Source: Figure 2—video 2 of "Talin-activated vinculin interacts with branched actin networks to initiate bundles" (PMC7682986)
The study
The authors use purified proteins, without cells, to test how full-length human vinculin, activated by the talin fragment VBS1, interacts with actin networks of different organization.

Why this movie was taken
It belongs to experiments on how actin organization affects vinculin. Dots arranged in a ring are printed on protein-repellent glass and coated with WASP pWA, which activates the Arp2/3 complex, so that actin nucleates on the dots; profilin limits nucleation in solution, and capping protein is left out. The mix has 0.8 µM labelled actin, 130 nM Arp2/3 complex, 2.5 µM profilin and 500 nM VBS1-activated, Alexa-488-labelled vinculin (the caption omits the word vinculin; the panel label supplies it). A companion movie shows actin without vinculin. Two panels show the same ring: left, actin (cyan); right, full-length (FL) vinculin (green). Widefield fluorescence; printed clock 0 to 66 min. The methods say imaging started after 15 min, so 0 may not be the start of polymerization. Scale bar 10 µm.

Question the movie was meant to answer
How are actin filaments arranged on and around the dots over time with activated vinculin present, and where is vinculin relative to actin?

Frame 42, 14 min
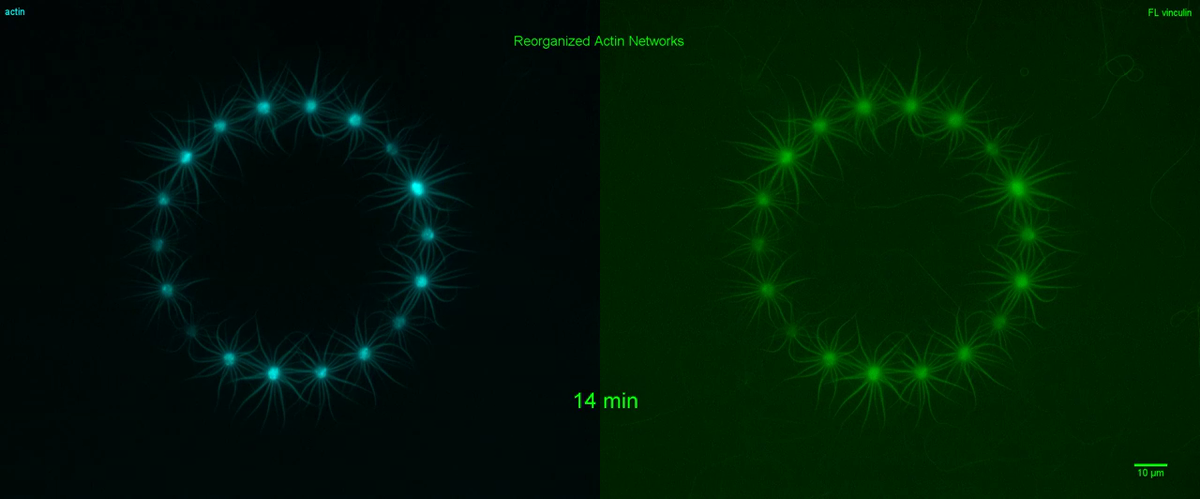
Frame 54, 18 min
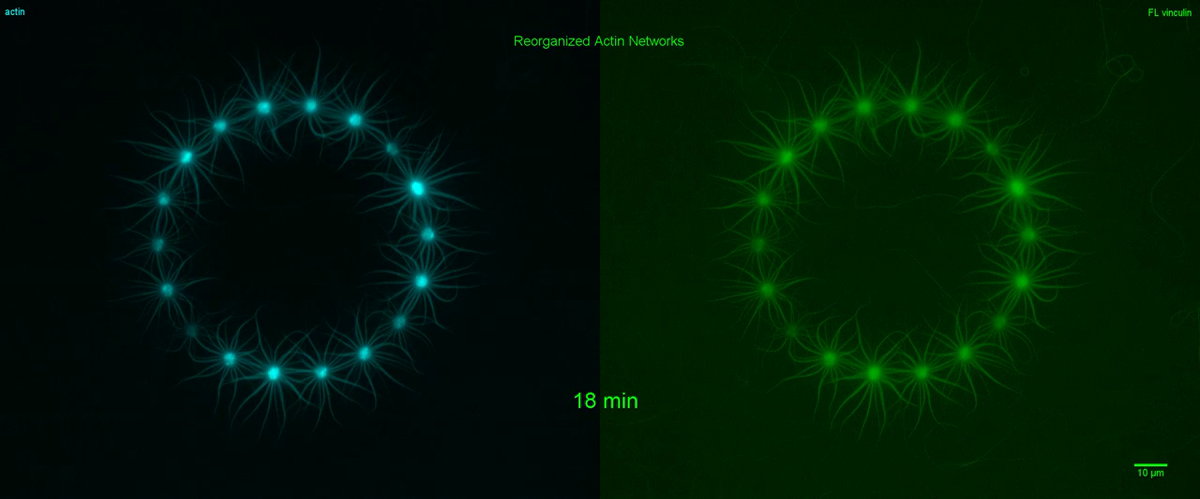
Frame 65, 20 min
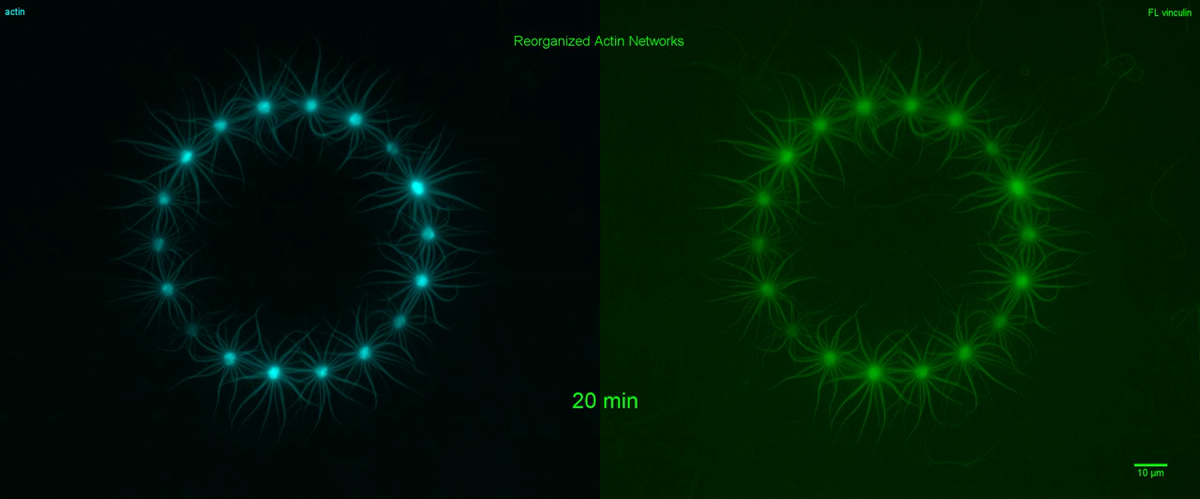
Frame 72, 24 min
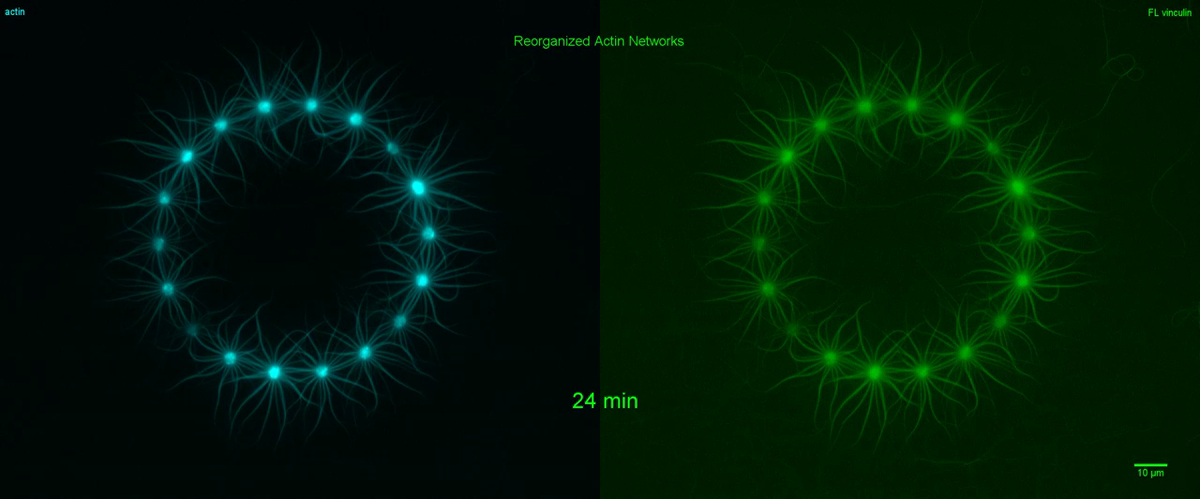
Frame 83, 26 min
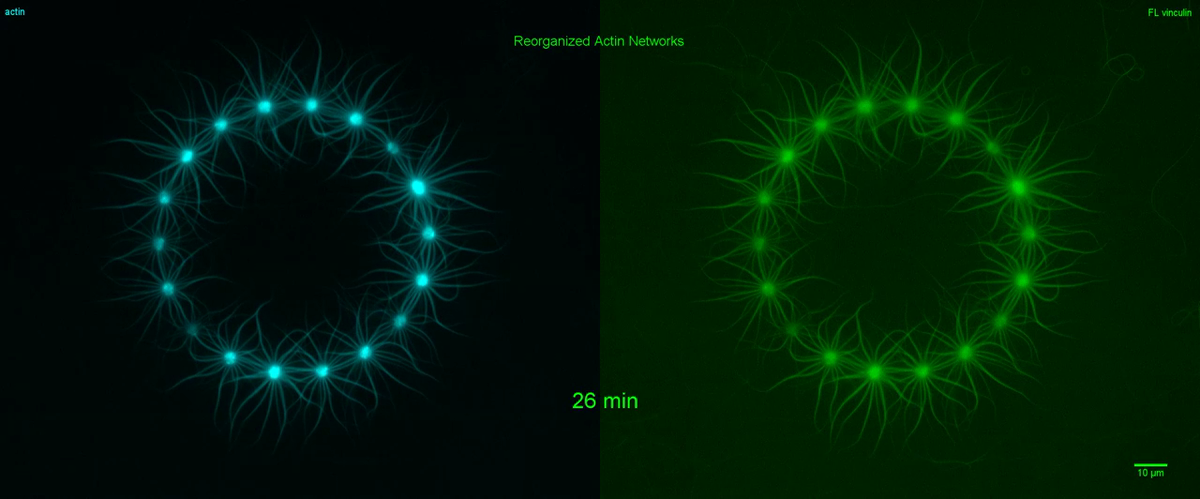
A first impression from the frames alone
Fibre shape is set at the growing tip and then frozen, even at strong curvature. Seen: curved stretches keep nearly the same course for tens of minutes while tips advance and shafts brighten. The hooked fibre is recognizable from 14 min to the end. Known: a free actin filament fluctuates, and a tightly crosslinked bundle resists bending. Inference: thin flexible tips wander, then later filaments and crosslinks lock in the bent path, or the surface and crowding hold it. If crosslinking sets the curve, vinculin bundles would carry a permanent record of the tip's path.

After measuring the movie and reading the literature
Curved actin bundles keep their path once grown
In two of two filmed rings of purified actin with vinculin, bundles lengthened along curved paths and the part already built stayed within a few tenths of a micrometre for 40 minutes in nearly all tracked points; what holds the curves was not tested.

What could not be tested comes first: no bundle was cut, released or put in flow, and height above the glass is unknown. The cause of the frozen shape is therefore inferred. What follows covers two rings with vinculin.

Printed dots nucleate actin; with activated vinculin the filaments collect into long, often curved bundles. The first reader proposed that shape is decided at the growing tip and then frozen.

The observation holds. The movie has 34 real images two minutes apart. After removing a stage drift shared by dots and fibres, 8,120 fibre points moved sideways by a median 0.04 µm in 10 min and 0.08 µm in 40 min; 3,300 points (98%) could still be followed at 40 min and 1.3% of them had moved over 0.5 µm. Artificially shifted images were tracked correctly. All 14 points on the hooked fibre stayed within 0.14 µm at the measured lags over 48 min. Tight bends (n = 80) were as steady as straight stretches. Appearance times run outward. One of one further vinculin ring agrees.

Some measurements limit the claim. Segments 4-20 min old straighten by 5-6% in 20 min. In the full ring the youngest segments are lost more often and may straighten by 19% (n = 26). Without vinculin, faint fibres in the dotted ring vanish (66% lost in 10 min against 2%), but strong ridges persist (1% lost), moving about twice as far, and in the vinculin-free full ring half of the points last 40 min. Persistence is stronger with vinculin but not unique to it.

Why curves hold is open. Tips with no visible crossing behind them (158 tip-times, median free length 10 µm) moved only 0.042 µm in two minutes. Free thermal bending would be much larger unless a tip held over a hundred tightly coupled filaments. I infer holding, or very strong drag, from outside, perhaps through the methylcellulose in the chamber, followed by thickening in place (55%). Internal locking by crosslinks is the main rival (28%) and fits the fall of mobility with age. Later buckling is unlikely, because curvature does not grow.

The source paper calls the bundles stable and flexible and plots curvature without time; all four Fig 2 images were viewed. The nearest opened outside paper describes irreversible bundling from branched asters with fascin; a model treats kinetic arrest. What remains new is the measured shape retention itself, a modest new case of a known kind.

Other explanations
1. Internal setting by crosslinks: filaments added to a bent bundle lock it, like laminated wood. About 28% as main cause. For: mobility falls with age; the slight straightening stops after about 20 min. Against: the newest, thinnest tips are already quiet. Needs release or cutting; untested.
2. Holding only by fibre crossings and captured tips. About 10%. For: many inside fibres join. Against: far-outside and inside points move alike (0.039 and 0.037 µm in 10 min, n = 939 and 2,288); 158 free-looking tips are as quiet.
3. Bends made later by buckling. About 4%. Against: curvature is flat or falls slightly after formation. The source paper's "could buckle" refers to the TIRF assay.
4. Artefact of repeated frames, compression or tracker locking. About 3%. Repeats were removed; pixel locking was found and corrected; shifted-image controls passed; the vinculin-free dotted ring gives a different result with the same code.

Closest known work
- PMC7682986 (source, opened): same bundles, called stable and flexible, with curvature measured in TIRF. Left as new: how little their course changes with time and age.
- PMC2538570 (passages opened), nearest outside paper: Arp2/3 asters with fascin form bundles that elongate and thicken, "essentially irreversible on the time scale of actin polymerization". Same: aster-grown bundles that do not reorganize. Differs: fascin; no tracking of bends in the passages read.
- PMC5187503 (passages opened): theory of growing bundles becoming kinetically arrested by entanglement, with bending expected above about 3 µm mesh. Differs: rigid rods, no path of a single bundle.
- PMC10802278 and PMC4556452: search openings only.
What is left: a per-point measure of shape retention, with vinculin, in two rings.

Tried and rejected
- Linear interpolation locked to pixels and gave too small displacements; replaced by cubic.
- A 13% curvature loss in the youngest segments vanished under time-symmetric selection in this movie, so it was a selection effect; the full ring still gives -19% with that selection (n = 26), so early straightening remains open.
- A shift toward the concave side (0.057 µm for age 0-4 min) hints at slight early relaxation, but its sign is not consistent in the full ring (+0.023, then -0.014).
- Full specificity to vinculin: rejected, since strong vinculin-free ridges and the vinculin-free full ring also persist in part.
- Wandering thin tips: not seen at 2-min sampling; faster or fainter wandering is untested.
- My earlier draft said vinculin-free ridges move 2.5 times more in pixels; with the two pixel sizes it is about 2 times in µm.

